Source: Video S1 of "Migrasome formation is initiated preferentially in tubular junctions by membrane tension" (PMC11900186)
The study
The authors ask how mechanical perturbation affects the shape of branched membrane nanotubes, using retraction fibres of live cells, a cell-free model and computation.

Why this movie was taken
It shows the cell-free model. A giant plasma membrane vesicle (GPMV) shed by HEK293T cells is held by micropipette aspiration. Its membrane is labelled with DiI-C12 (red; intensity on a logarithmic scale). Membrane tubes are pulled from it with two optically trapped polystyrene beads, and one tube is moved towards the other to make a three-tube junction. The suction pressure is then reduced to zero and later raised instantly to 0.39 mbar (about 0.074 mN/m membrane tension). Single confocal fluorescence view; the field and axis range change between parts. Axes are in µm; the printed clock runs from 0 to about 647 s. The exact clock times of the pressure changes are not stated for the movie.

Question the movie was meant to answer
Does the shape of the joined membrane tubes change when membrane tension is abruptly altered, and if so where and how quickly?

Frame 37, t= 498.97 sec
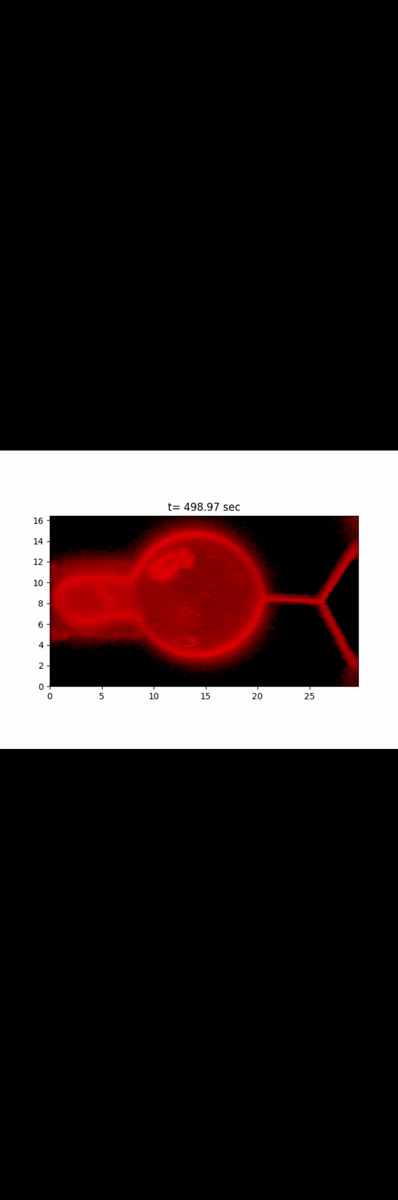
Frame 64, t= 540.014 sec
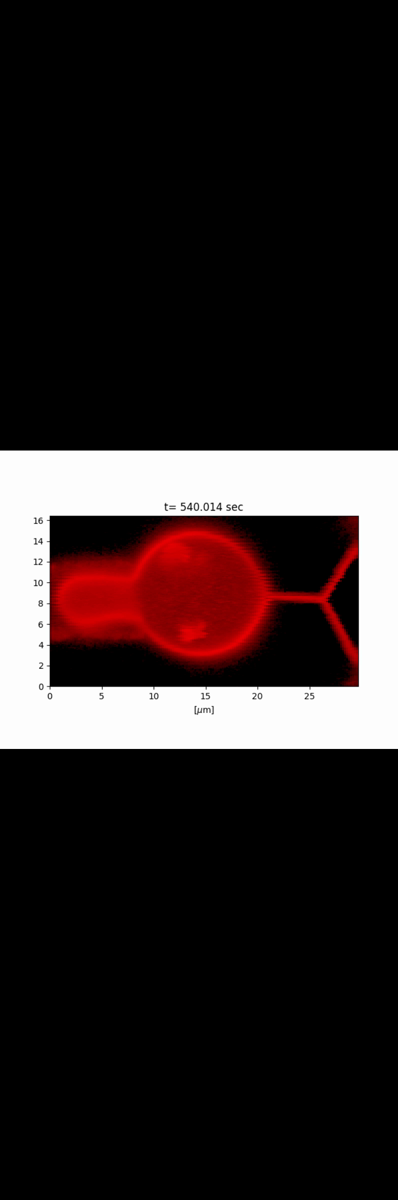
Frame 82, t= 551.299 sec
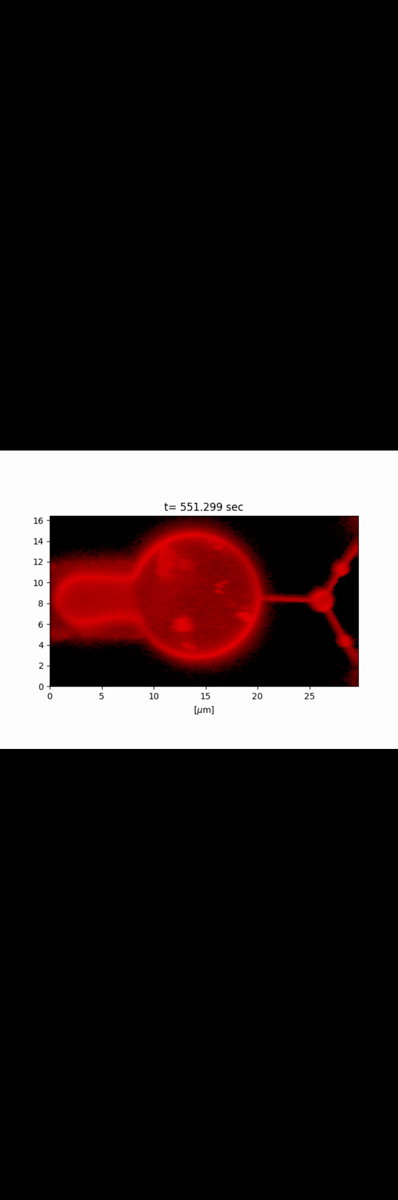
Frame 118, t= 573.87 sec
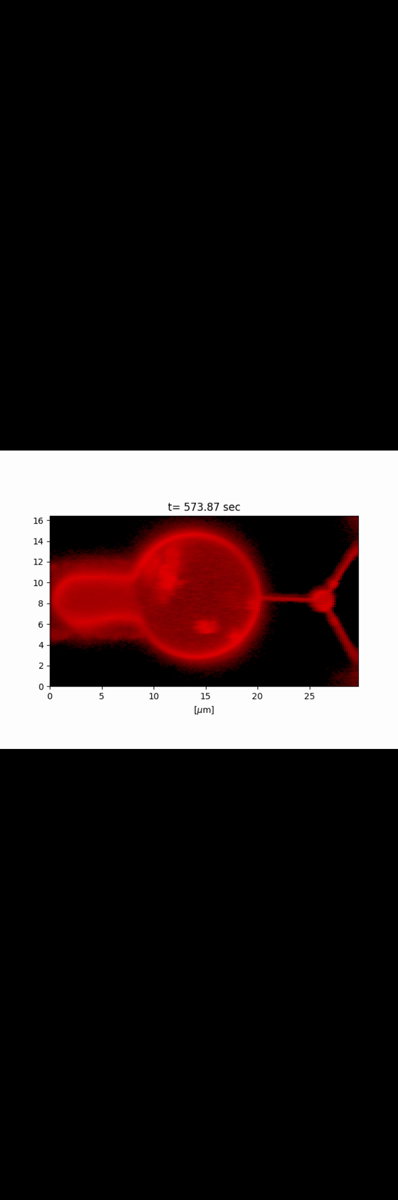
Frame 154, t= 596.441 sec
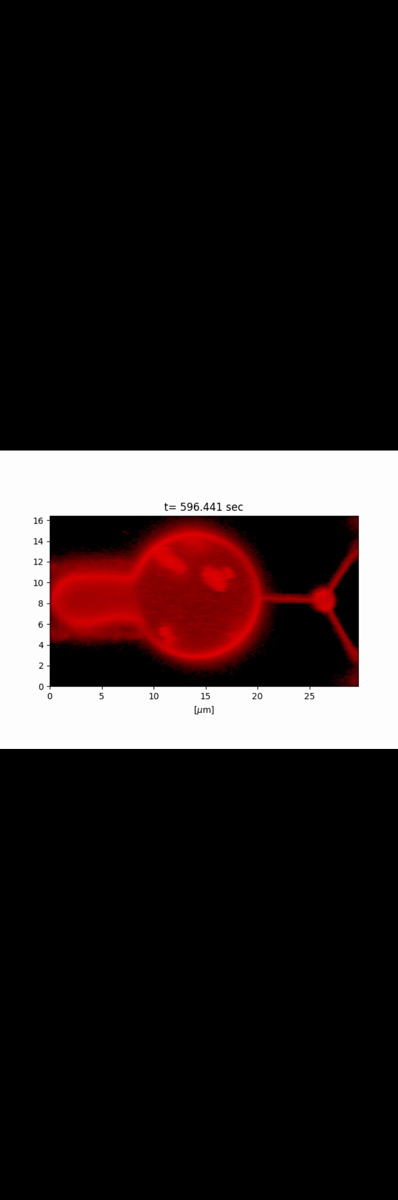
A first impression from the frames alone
Branch bulges vanish into the junction without making it measurably larger. Seen: both branch bulges move toward the junction and are gone by 585.2 s, while the junction's apparent width stays at or slightly below its starting value. Inference: the branch bulges look a little over half as wide as the junction, so even after allowing for blur their combined volume may be roughly a fifth or more of the junction's. Adding it should widen the junction by about 6-10%, near or above the few per cent scatter. The notes called the volume too small to see, but the budget does not clearly close. If the stem carried the extra fluid away within about 20-30 s, the junction itself should then have drained at a similar rate, yet it persisted for another 60 s. That tension argues against simple slow drainage and for either a preferred junction size, loss of fluid along the branches toward the beads, or permeation across the membrane.

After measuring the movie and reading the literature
Small swellings empty into a slightly growing junction
In the one event filmed, two small swellings shrink over about 30 seconds as they move to the tube junction, which grows by 2-3% in blurred radius and then slowly shrinks, so the film does not show that fluid goes missing.

What could not be tested comes first: there is one movie, one event, log-scaled compressed images and no dye for the fluid. Where the fluid goes is therefore inferred.

When suction is suddenly raised on a vesicle with three joined tubes, a large bulge appears at the junction and a smaller one on each branch. The first reader saw the branch bulges vanish without enlarging the junction, and suspected missing fluid.

The disappearance is real for 2 of 2 bulges. They creep toward the junction, narrow as they go (upper 1.54 to 1.01 um in display width) and are gone by 585 s. The constant junction is not confirmed. Its blurred radius averages 1.15 um in the first two images, 1.18 um in the next five and about 1.13 um at the end. The rise is 2.1% (z 2.8), or 2.5-3.4% (z 4.2-4.4) when thresholds follow the junction's own brightness. Artificial enlargements of 2-6% are read back correctly. The weakness is that only two images define the start, and the step comes within 5.6 s, with a modelled gain of 0.23-0.29 um3 against 0.05-0.12 um3 lost by the bulges in that interval. So the growth is probably real, but that the branch bulges supplied all of it is not shown.

A blurred-shell model puts the bulges at 12-27% of junction volume. The total afterwards differs from the start by +7 to -4%, depending on assumed blur. No missing fluid is demonstrated; a small leak toward the beads, out of view, is not excluded.

The supposed conflict of rates is weak. A small bulge has higher pressure, less volume and a shorter path than the junction. Bead forces of about 20 pN imply tubes of 21-22 nm radius, for which water flow empties a bulge in 24-32 s and drains the junction by 0.15-0.20% per s; about 30 s and 0.32-0.39% per s are observed. Against this, no single radius fits both rates, and a fuller simulation empties the bulges too early at the radii that drain the junction fast enough. Permeation is about ten times too slow for an assumed typical permeability. A preferred size is unlikely, since the junction keeps falling.

The source paper already states that the tubule bulges shrink, move and merge, explains it by lower pressure in the junction-only state, and notes minutes-long relaxation. The nearest earlier paper reports swellings in single tubes of the same vesicles that move and vanish in 29 s on average, with liquid flow back to the vesicle. What remains is a small unplotted detail in one event: the junction's slight rise and slow decline.

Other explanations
1. Early junction growth not supplied by the visible branch bulges (late inflow from tubes outside the field, or settling or refocusing just after the tension jump): about 25%. For: step size and timing, only 2 early images. Against: steady GPMV edge, correct control, rise kept with rim-relative thresholds. The branch bulges could still drain into the junction.
2. Partial loss along the branches toward the beads: about 15% as a contribution. The ends are out of view; a loss of a few per cent of junction volume fits the budget at the widest assumed blur (-3.9%). Not testable here.
3. Preferred junction size: about 3%. Against: the junction rises and then keeps falling, no plateau.
4. Water permeation: about 2%. An assumed typical permeability of 50 um/s and 205 Pa give 0.03% per s for the junction, ten times too slow.
(Rivals can overlap, so these do not sum to one with the best explanation.)

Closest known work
PMC11900186 (source, opened): same event, shrinkage, migration, merging and minutes-long volume relaxation; no measured junction size or volume budget.
PMC9950420 (opened): same vesicle type, single tube, tension jump of the same kind; swellings move along the tube and, without TSPAN4, vanish in an average of 29 s (HEK293T) or 73 s (NRK); describes slow loss of tube volume by liquid flow into the GPMV. Nearest earlier paper; it has no junction. What is left as new is only the junction's small rise and slow decline, in 1 event.
PMC3211838 (opening of abstract only, not opened): nanotube junction mechanics.

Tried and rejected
Recovering the log-display mapping from a photon-count ladder failed (comb from video quantisation). Blur width and log constant are degenerate (similar fit error for all), so volumes are given over a range. My first version said the budget was conserved within about 5%; the check shows +7 to -4% by blur and jumps of 11-13%, so that claim is withdrawn. The first version also called both flow rates consistent with one tube; the simulation speaks against that. The step was noticed in the data before it was tested. Single-threshold radii gave a 1-2.5% rise. One GPMV edge fit failed (image 208). Literature searches for bulge coarsening gave nothing closer.

